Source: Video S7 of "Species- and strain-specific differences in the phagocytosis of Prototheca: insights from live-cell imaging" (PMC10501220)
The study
The authors mix cultured macrophages with Prototheca, a non-photosynthetic alga that infects cattle and humans, and film them to follow over time how the macrophages deal with different species and strains.

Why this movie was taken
It belongs to a set comparing two macrophage lines and two P. bovis strains. Here, cells of the mouse macrophage line J774A.1, activated with PMA beforehand, are exposed to P. bovis strain HP40, isolated from a cow with mastitis, at three algal cells per macrophage. Red is Magic Red cathepsin L, a dye activated by cathepsin L, a protease used in this study as a marker of late phagosome maturation. The grey image shows the macrophages and the unlabelled algae. Single panel, ×20 objective, 37 °C, one frame every 30 s for 1 h; the printed clock runs from 00:00:00 to 01:00:00. Scale bar 20 µm.

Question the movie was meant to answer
What happens between the macrophages and the algal cells over an hour, and does the red signal change in relation to the algae, and if so when and where?

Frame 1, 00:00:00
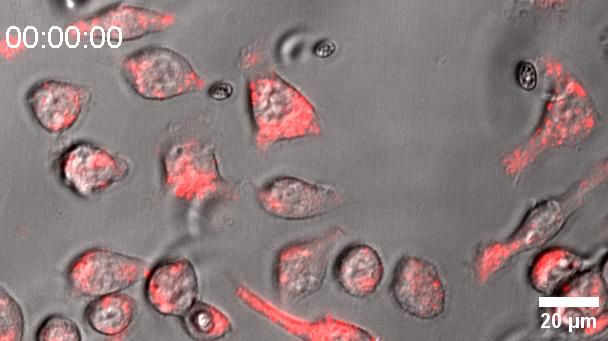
J774A.1 macrophages take up particles by phagocytosis: surface receptors bind the target, actin pushes membrane around it, and the sealed phagosome then acidifies and fuses with late endosomes and lysosomes that deliver proteases such as cathepsin L. The prey here is *P. bovis* HP40, a walled alga several micrometres long, so engulfing one takes a large area of membrane. The experiment asks whether the macrophages find and ingest these algae, and whether cathepsin L activity then builds up around them.

At time zero, the macrophages already hold active cathepsin L. Magic Red marks granules and dense clusters in nearly every cell, often beside a signal-poor area that is probably the nucleus, so this is most likely the resting lysosome pool. Its level varies widely between cells, so overall brightness cannot by itself report phagosome maturation; a new rim or cluster at an alga would be better evidence.

Three dark-walled algae with granular contents lie outside the macrophages and carry no signal. One sits just off the tapered, Magic Red-rich tip of a macrophage and another lies against or very near a spread cell, but neither is visibly enclosed. A refractile body in a small macrophage at the lower edge might be an alga ingested earlier. Some macrophages are elongated and polarised, suggesting motility, while others are rounded.

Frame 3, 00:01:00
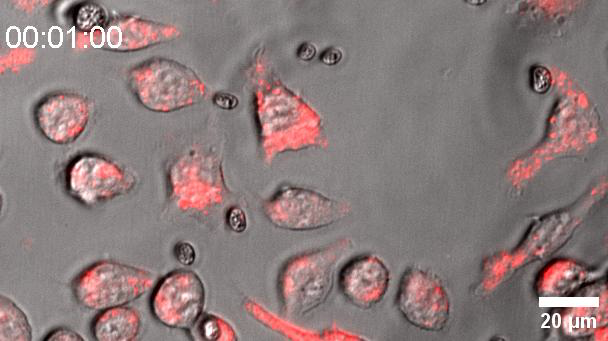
More algae are reaching the macrophages by sinking rather than by being captured. The out-of-focus shapes at time zero have sharpened into walled cells: one beside the Magic Red-rich spread macrophage left of centre, one just above a rounded macrophage, and a partner for the lone alga at the top. A larger, granular alga, about 10 µm across and perhaps a sporangium packed with endospores, has landed on or against the elongated macrophage at the upper left. The first count of three therefore missed algae still above the focal plane.

At the right, the alga has moved relative to its spread macrophage and now touches the cell's upper tip. The macrophage may have bound and pulled it, but passive drift could also explain the shift. The alga off the tapered macrophage has kept its distance.

No macrophage visibly encloses any of these algae, and no new Magic Red rim appears around them, as expected before a phagosome has sealed and fused with lysosomes.

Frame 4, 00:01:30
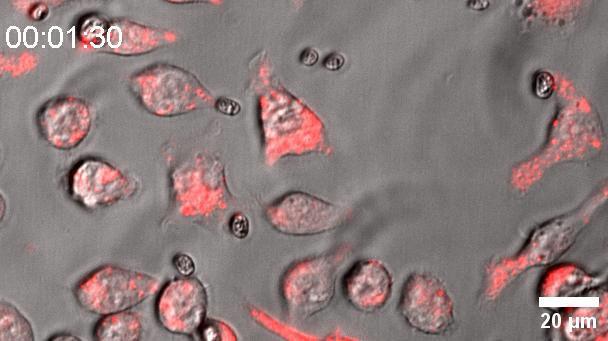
The macrophages are moving from proximity to contact with the algae. The tapered macrophage at the upper left has stretched its Magic Red-bearing tip across the small gap, and it now meets the alga that had stayed just out of reach. That alga held its place relative to its neighbours, so the macrophage closed the distance, probably by actin-driven protrusion. Whether it sensed the alga or was already extending that way cannot be told yet.

Elsewhere the alga moved: the one above the rounded macrophage has come down onto the cell's edge, and the large granular alga has shifted further over its elongated partner. Settling, or pulling by the macrophage, could explain either. The right-hand alga stays against its macrophage's tip.

Most other displacement is shared drift of the whole field, which also brings into view an alga overlapping signal at the upper left edge; it may be inside or on top of a macrophage. At the newly touched algae, no cup or cathepsin L rim is visible.

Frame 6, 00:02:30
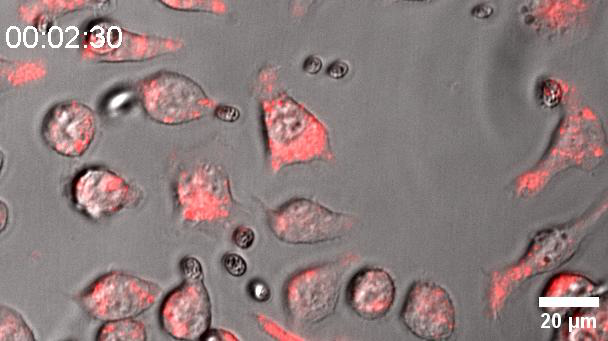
The macrophages are turning contact into engulfment. The rounded macrophage at the lower left, which only touched its alga a minute ago, has pushed a neck of cytoplasm up around the alga's base and become pear-shaped. Such fast local bulging fits actin building a phagocytic cup after receptors bind the wall, though most of the alga still protrudes and the cup looks open.

At the right, Magic Red spots now overlie the alga, which was signal-poor at the macrophage's tip. The macrophage has probably spread lysosome-bearing cytoplasm over or around it; this need not mean that a sealed phagosome has already fused with lysosomes. The alga beside the Magic Red-rich macrophage left of centre also has a faint signal at its edge, already hinted at earlier, suggesting a thin process reaching it.

The tapered macrophage keeps its granule-bearing tip on its alga without visible progress. More algae are still sinking in below the cell left of centre and behind the tapered one.

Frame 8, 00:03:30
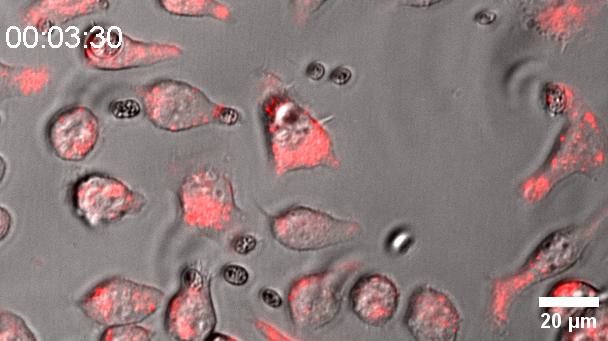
The macrophages are now advancing around algae they hold. In the lower-left cell the neck has widened into a broad sleeve that reaches most of the way up its alga, and fine spikes stand out beyond it. These are probably actin-rich filopodia or ruffles at the cup's rim, though a sealed phagosome cannot be confirmed. The tapered macrophage, stalled a minute ago, has drawn its alga slightly toward the cell body, and Magic Red-bearing cytoplasm now flanks it. Lysosomes already packed in that tip could explain the signal without new fusion.

At the upper left, the elongated macrophage's outline now appears to run around the large alga, suggesting enclosure, although overlap remains possible.

Supply from above continues: a refractile body, probably an alga, has dropped onto the Magic Red-rich central macrophage within 30 s, and the darker signal beside it is probably optical shading. The alga behind the tapered macrophage has settled, shows several internal compartments consistent with endospores, and now lies closer to that cell's rear.

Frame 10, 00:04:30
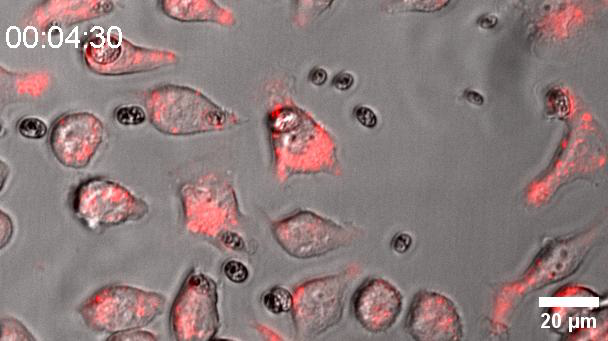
The macrophages are pulling their catches in without yet closing around all of them. The lower-left cell's alga has sunk as the neck is absorbed into a rounder body, and the cup's spikes have shortened; a few still stand at the tip, so actin is probably still working there and the cup may be open. The tapered macrophage has drawn its alga roughly 2 µm further, inside the cell outline, with a thin tip now extending beyond it. Transmitted light cannot prove that a phagosome is sealed.

The Magic Red-rich macrophage to the left of centre is reeling in its alga through the thin process suspected earlier: Magic Red spots reached the alga first, then it turned and moved against the cell body, most likely by actomyosin traction.

None of these algae gains a complete Magic Red rim, so uptake is outpacing visible lysosome delivery. Strong signal does flank the body on the central macrophage, now clearly oval and alga-like, but these lysosomes were already there and refraction may distort them. At the bottom, a larger granular alga has landed by 00:04:00 on a small one lying beside a macrophage, and the pair now touches that cell.

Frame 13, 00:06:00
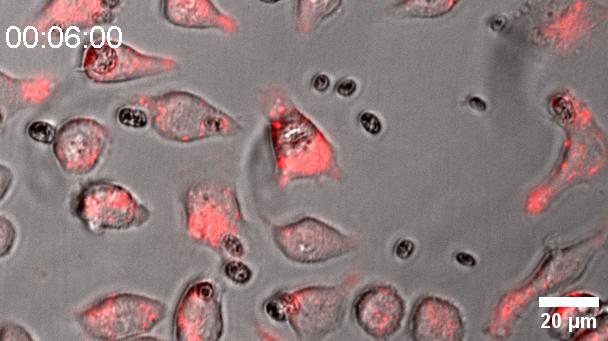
The macrophages are starting new captures while the first ones only begin to gain cathepsin L signal. At the bottom, the macrophage takes in one of the two algae at its edge: from about 00:05:30 the granular one slides into the cell margin, with Magic Red spots now over it, while the small dark one is left outside. Lysosomes probably moved in with the advancing cup, so this need not be phagosome fusion. At the tapered cell's first alga, Magic Red roughly doubles between 00:05:00 and 00:06:00, soon after it was drawn inside, as early fusion or crowding of lysosomes would produce.

The right-hand macrophage's tip, which put out spikes early in the interval, now wraps its alga in a smoother outline. The lower-left cell keeps ruffling at its cup, and its alga now sits deeper, with Magic Red along part of its edge. The body on the central macrophage has shifted inward, consistent with uptake.

The macrophage left of centre has drawn a second alga up to the first, probably through the same process, and the rounded macrophage at the left now touches its neighbouring alga. None shows a clear, complete new Magic Red rim, and another alga has just settled.

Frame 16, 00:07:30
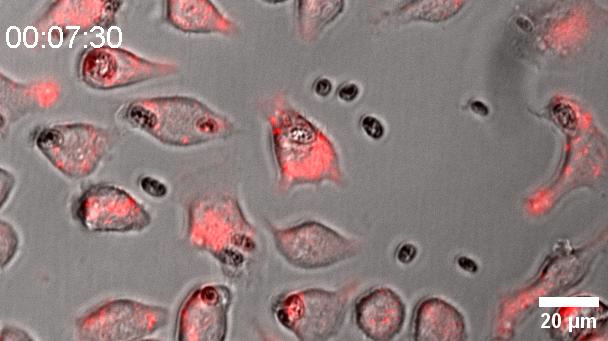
The macrophages are now capturing algae in parallel, and a single cell can run two captures at once. The tapered macrophage, its first alga held at one end, has taken in the one behind it: Magic Red-bearing cytoplasm reached along the alga's side, then the cell pulled it in, leaving a thin veil of membrane beyond it. The bottom macrophage likewise draws the small dark alga inside its outline, next to the granular one it already holds. The rounded macrophage at the left has gone from touch to a deep cup, becoming teardrop-shaped. The spread macrophage at the upper right draws an alga about 8 µm toward itself while neighbouring free algae hold position, so traction by an unseen process is likelier than drift.

Cathepsin L signal may now be building around earlier captures. Magic Red is stronger at the tapered cell's first alga and more continuous around the large upper-left alga; the bottom macrophage has concentrated it over its granular alga but not yet over the small one. Lysosomes fusing with phagosomes would explain this, but crowding around them remains possible. Freshly caught algae still lack a full rim.

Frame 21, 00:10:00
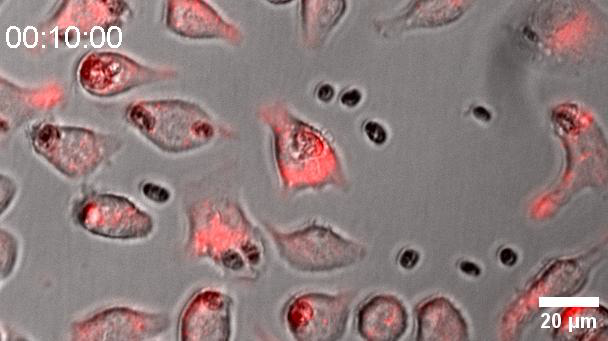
The macrophages are completing their cups, and cathepsin L activity is now rising at algae that were signal-poor when caught. The macrophage left of centre throws out ruffles beyond its two algae, then draws them into one smooth veil around the pair. The lower-left cell retracts its lateral veil, and the rounded macrophage at the left now runs its outline around its alga. Actin disassembly after closure would explain this smoothing, though sealing remains unproven.

Magic Red more than doubles over the tapered cell's second alga and rises about threefold at the left cell's alga; it also grows dense over the large upper-left alga and the bottom pair. The rest of the tapered cell does not brighten and free algae stay unlabelled, so this fits lysosomes fusing with young phagosomes better than the resting pool alone; crowding remains possible. The central macrophage ruffles beside its alga, and signal partly rings it. The alga also loses its refractile look, but free algae darken too as the focus sinks, so that alone does not show deeper uptake.

Free algae away from cells stay put, and another has settled. The upper-right macrophage gains little on its alga.

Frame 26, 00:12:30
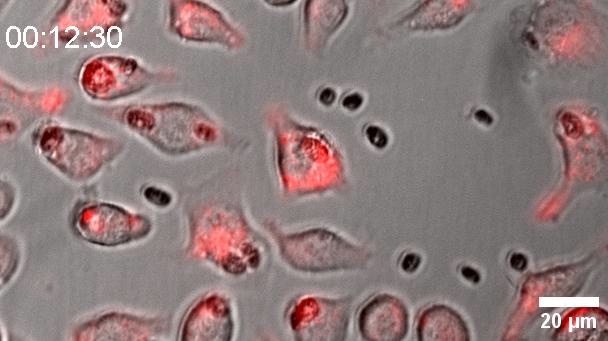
The macrophages have shifted from closing cups to delivering lysosomal protease, as cathepsin L activity now concentrates on algae in several cells at once. Magic Red fills in over the rounded left cell's alga, which was mostly dark when engulfed, and left of centre it about doubles over the second alga of the pair, whose ruffles have withdrawn. In the central and right-hand cells it tightens into compact, alga-shaped patches. Free algae stay signal-poor, so the gain depends on uptake and fits stepwise lysosome fusion, although overlying lysosomes could still contribute.

In the elongated upper-left macrophage, a refractile body beside the large alga now looks dark-walled and partly labelled. Free algae blacken in the same way as the focus sinks, so this need not be a change in the cell; the body could be a second alga or a vacuole.

Recruitment continues too: the lower-right macrophage abruptly reshapes its end near a free alga, and a fine process seems to touch it. That alga shifts about 3 µm while its neighbours hold position, suggesting contact by the cell.

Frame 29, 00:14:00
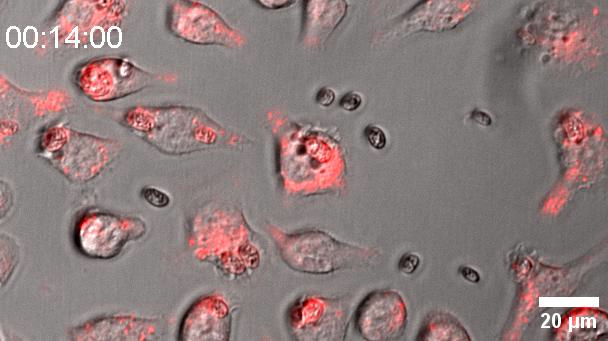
The lower-right macrophage has captured the alga it was touching. By 00:13:30 it has pushed a broad arm of cytoplasm up around the alga's base, and at 00:14:00 ruffles crown the alga and Magic Red spots overlie it. Actin-driven cup extension probably carried lysosomes along, since signal this early need not mean fusion.

The focal plane shifts in the last 30 s, so the sudden sharpening and brightening across all the cells is not a burst of protease activity. The sharper view does show that cathepsin L signal lies around and over most engulfed algae, while free algae, whose internal compartments are now clear, remain unlabelled. This supports uptake-dependent delivery. The second body in the elongated upper-left macrophage looks refractile and mostly unlabelled in this view, unlike the large alga beside it.

The small lower-left macrophage rounds up, leaving a narrower lobe at one end, probably through cortical contraction.

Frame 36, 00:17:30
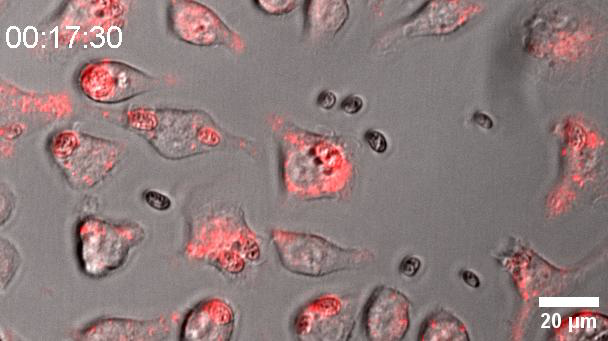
The macrophages are consolidating what they have caught: membrane activity dies down around held algae while cathepsin L activity stays concentrated on them. The rounded macrophage at the left briefly forms a bubble-like ruffle beside its alga, then withdraws it within a minute and keeps a smooth margin around a Magic Red-rich alga. The central macrophage also loses its ruffles as signal gathers around its alga among several dark, round bodies, which could be vacuoles or algal compartments.

The bottom macrophage's dense signal resolves into its two catches, a strongly labelled oval alga and a rounder, less labelled one, as they move apart within the cell. The lower-right macrophage draws its recent catch deeper, and Magic Red spots now cluster there while ruffles spread past it, so uptake is still active.

Labelled algae keep recognisable walls, so protease delivery has not visibly broken them down. Free algae stay unlabelled. The small lower-left macrophage turns angular, so its rounding was transient, probably reversible cortical remodelling.

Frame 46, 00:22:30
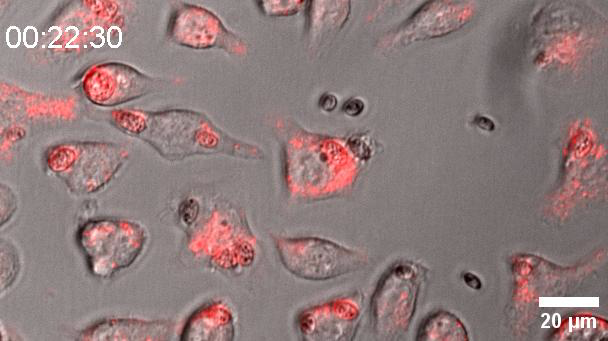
The macrophages begin another round of captures, with earlier catches already rich in cathepsin L activity. The cell left of centre, holding two labelled algae, takes a third: the alga slowly turns and advances from the start, then jumps about 20:00–21:00 as spiky ruffles appear beyond it. Motion before visible membrane suggests traction by a thin process. The central macrophage similarly draws in a neighbouring alga and covers it with ruffles by 21:30. At the lower edge, a signal-poor macrophage lengthens upward and encloses an alga at its tip, so a bright lysosome pool is not required for capture.

New and old algae now sit in the same cell as an internal comparison: fresh catches remain mostly unlabelled, while earlier ones carry strong Magic Red. Delivery therefore appears local to each phagosome and delayed after uptake, rather than cell-wide. The left macrophage's alga has a more continuous rim, and the lower-right cell's signal compacts around its catch as its ruffles withdraw. Walls remain recognisable.

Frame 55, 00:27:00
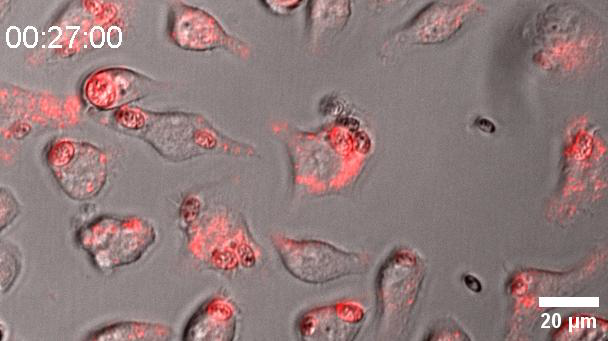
The macrophages now repeat the same sequence on each alga: pull, cover, then deliver cathepsin L. The central macrophage's latest catch, ruffle-covered and mostly unlabelled at 00:22:30, gains Magic Red from about 00:24:00 and is clearly labelled by 00:27:00. The third alga in the cell left of centre and the one at the tip of the lower-edge macrophage also change from dark to labelled. This puts the delay after coverage at very roughly three to five minutes, and its recurrence on new algae supports lysosomes fusing with successive phagosomes.

Meanwhile the central macrophage reaches the long-free pair above it. The nearer alga edges closer by 00:24:00, has spiky ruffles around it at 00:25:00, and is drawn against the earlier catches by 00:26:00; its partner stays put until then, but by 00:27:00 is moved and ruffled too. Three or more catches have evidently not exhausted this cell's actin machinery. Untouched algae remain unlabelled, and walls persist inside.

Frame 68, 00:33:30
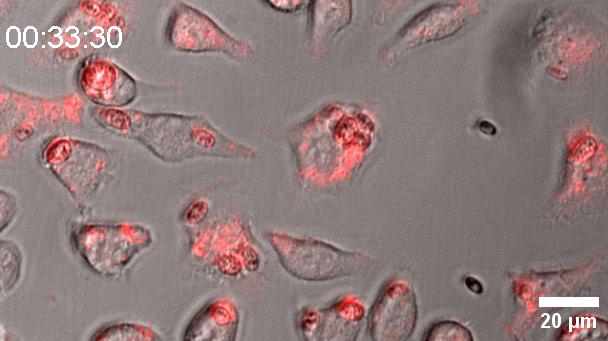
The central macrophage finishes its latest double capture and extends the pull, cover, deliver sequence. Spiky ruffles still crown the outer alga at 00:28:00, shrink by about 00:30:00, and are largely gone by 00:32:30 as the pair is drawn into the cluster of earlier catches. Magic Red then appears on the outer, previously unlabelled alga, about five to six minutes after ruffles reached it, broadly matching the earlier delay. Overlying lysosomes could add to the signal. The cell also withdraws its Magic Red-tipped side arm and rounds up, probably as cortical actin contracts and membrane is redirected around its cargo.

Other loaded macrophages keep remodelling: the upper-left cell shortens into a smooth oval around its large labelled alga, while the rounded left cell grows a pointed process downward, so it still protrudes while holding a catch.

Engulfed algae keep visible walls under sustained cathepsin L signal, with no clear breakdown, and the two isolated algae to the right remain uncaptured and unlabelled.

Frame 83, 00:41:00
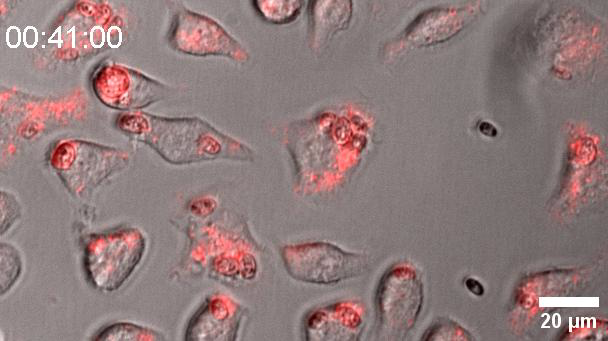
The macrophages have shifted from capturing algae to rearranging the ones they hold; no new uptake is visible. The tapered cell first thins the neck between its left-end alga and its body by about 00:36:00, then reels that alga roughly 6 µm inward, with fine spikes beside it at 00:41:00. The bottom macrophage likewise brings its two labelled algae closer together. Actomyosin contraction, perhaps with microtubule-based transport, could gather phagosomes this way. The outlying third alga of the cell left of centre turns while still labelled.

Loaded cells also keep protruding. The rounded left macrophage withdraws its downward process by 00:37:00 after a brief ruffle, grows another rightward, then begins extending downward again. The upper-left cell changes from oval to teardrop, its large alga at the blunt end.

Magic Red remains concentrated on engulfed algae without a clear further rise, suggesting sustained protease activity, yet their walls still persist. The two isolated algae stay unlabelled and out of reach, so contact probably now limits uptake.

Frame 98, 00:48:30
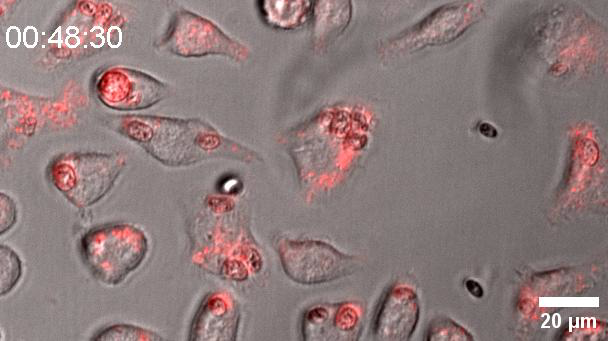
The macrophages are packing their catches deeper into the cell body, and no new uptake is visible. The tapered cell finishes reeling in its left-end alga: the neck is broadening by about 00:43:30, and by 00:48:30 the alga sits within a smooth cell outline, turned slightly. The cell left of centre gradually brings its outlying third alga into line with its body, and a cleaner margin now runs up to it. Cortical contraction with membrane flowing around the cargo would do both.

Cathepsin L signal no longer climbs. At 00:45:30 Magic Red dims by roughly a tenth in cells across the whole field between two frames and stays lower; so sudden and shared a step is most likely instrumental. It accounts for most of the fading over the tapered cell's left alga and the bottom macrophage's dimmer left alga, so neither shows falling protease activity. Walls still persist.

In the small lower-left macrophage, clustered Magic Red granules spread along the rounding margin, suggesting lysosome redistribution without a visible catch. A refractile body, probably a late-sinking alga, arrives after 00:47:00 beside the third alga, offering a fresh target; the two isolated algae remain unlabelled.

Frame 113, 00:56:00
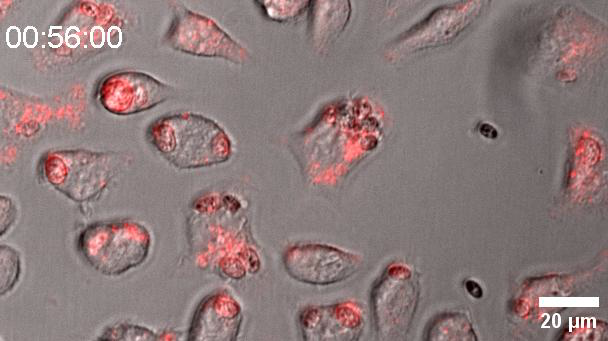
The macrophages resume capture as soon as new targets land, so the earlier pause reflected a shortage of reachable algae rather than exhausted capacity. The late-sinking alga settles by 00:50:00 above the cell left of centre, which turns it and pulls it beside the third alga by about 00:53:30, with ruffles at its margin. Another alga lands against the loaded central macrophage; ruffles cover it by about 00:52:00, and it is packed into the cluster by 00:56:00. Both newcomers are at most faintly labelled, as expected if each phagosome acquires lysosomes on its own schedule.

The central macrophage's large, early catch meanwhile loses its Magic Red: signal over it falls by roughly two-thirds between 00:53:00 and 00:56:00 as it shifts about 2 µm toward the cell edge. Labelled neighbours stay bright, so bleaching or focus explains this poorly. Its phagosome may have leaked, since in other cells released Magic Red dye dissipates when organelles are permeabilised (PMC5026700); rearrangement within the crowded cluster or partial expulsion are alternatives.

The tapered cell withdraws both thin ends between about 00:52:00 and 00:55:00, becoming a compact oval with an alga at each pole, probably through actomyosin contraction; Magic Red strengthens over both algae. The bottom macrophage's left alga stays dim, and the two isolated algae remain unlabelled.

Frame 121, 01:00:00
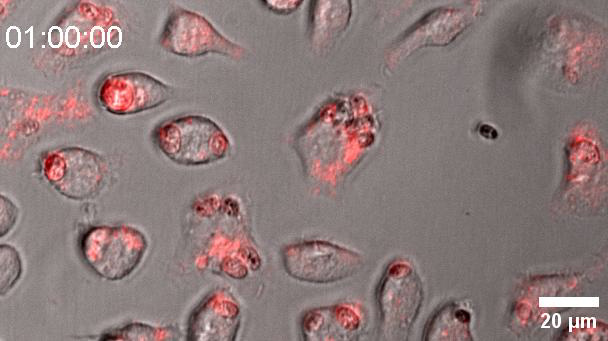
The macrophages keep capturing to the end of the hour: a cell at the lower edge, with no visible catch before, takes one of the two long-isolated algae. The cell's margin bulges toward the alga by 00:56:30, just as the alga starts to turn; it then travels about 9 µm to the cell while the other isolated alga stays put. Directed traction, probably through a thin process, therefore fits better than drift. Membrane ruffles surround it by 00:59:30, and by 01:00:00 it sits at the cell's tip under faint Magic Red, probably from lysosomes in the covering cytoplasm, and not provably sealed in.

The algae taken most recently by the cell left of centre and the central cell gain partial signal by about 00:57:00, within the delay of earlier catches. The central cell's large early catch stays nearly unlabelled, with spikes of membrane above it, so gaining cathepsin L signal is not always lasting.

The rounded left macrophage withdraws its lateral process between 00:56:30 and 00:58:30, probably by cortical contraction, leaving a ruffled edge and a strongly labelled alga at the opposite pole. Most earlier catches keep cathepsin L signal and recognisable walls: maturation has advanced, but clear destruction has not followed within this hour.

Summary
J774A.1 macrophages capture *P. bovis* by contact, traction and engulfment, then concentrate cathepsin L signal around the algae. At 00:00:00 Magic Red marks an existing lysosome pool, and algae are still sinking into reach. From 00:01:30 macrophages touch algae, extend cups and ruffles, and enclose several by about 00:10:00, probably through actin-driven protrusion and actomyosin pulling. Cathepsin L signal gathers at these algae between about 00:05:30 and 00:12:30. Later catches at 00:20:00–00:27:00 repeat the order: dark when covered, labelled roughly three to six minutes later, as expected if lysosomes fuse with each phagosome. The central macrophage collects many algae without losing its capacity for more. From 00:33:30 to 00:48:30 macrophages mainly rearrange and pack their catches, because few algae remain within reach. New captures follow when algae land around 00:49:00, and a cell at the lower edge pulls one in at 00:56:30–01:00:00. Most engulfed algae keep recognisable walls throughout, but one large early catch loses its Magic Red at 00:53:00–00:56:00.

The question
The movie answers this partly. It clearly shows macrophages engulfing most algae they contact, and cathepsin L signal changing locally: algae are dark outside cells and mostly dark at capture (00:04:30), then labelled inside them (00:12:30, 00:33:30). The signal appears at the engulfed algae within minutes, including catches made around 00:52:00–00:53:30, which are partly labelled by 00:57:00; the remaining free alga is unlabelled. The movie does not prove phagosome sealing or fusion, because overlying lysosomes could contribute. Focus sinks until a reset at 00:14:00, and the signal drops across the whole field at 00:45:30, so small changes at those times are not biological evidence. Nor does it show killing: walls persist, and viability is not reported. One strain alone allows no comparison.

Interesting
First, algae move toward macrophages before membrane visibly surrounds them, about 9 µm at 00:18:00–00:22:00 and again from 00:56:30. Thin filopodia probably pull them; macrophages are known to hold surface-bound bacteria with filopodia while a lamellipodium pushes underneath (PMC3791455). I am fairly confident of directed traction, less so of the structure. Membrane-labelled, high-resolution imaging with actin or myosin inhibitors would test this.

Second, phagosomes in one macrophage behave independently. New catches are dark beside labelled ones, and the central cell's large alga loses about two-thirds of its signal or more while its neighbours stay bright. I am fairly confident of the differences, but not their cause: recent uptake explains the dark newcomers, whereas the loss could mean a leaking phagosome, partial expulsion or rearrangement in the cluster. Tracking LAMP1, pH, a membrane-damage marker such as galectin-3 and an outside-only algal stain for each phagosome would separate these.

Third, the tapered and upper-left macrophages carry scattered Magic Red at first, but by 00:33:30 it lies mostly on their algae, and the tapered cell's body has become nearly signal-free. Phagosomes may draw in much of the lysosome pool, perhaps limiting later delivery. Confidence is moderate, since bleaching or focus could contribute. Preloaded dextran, alga-free controls and three-dimensional quantification would test it.

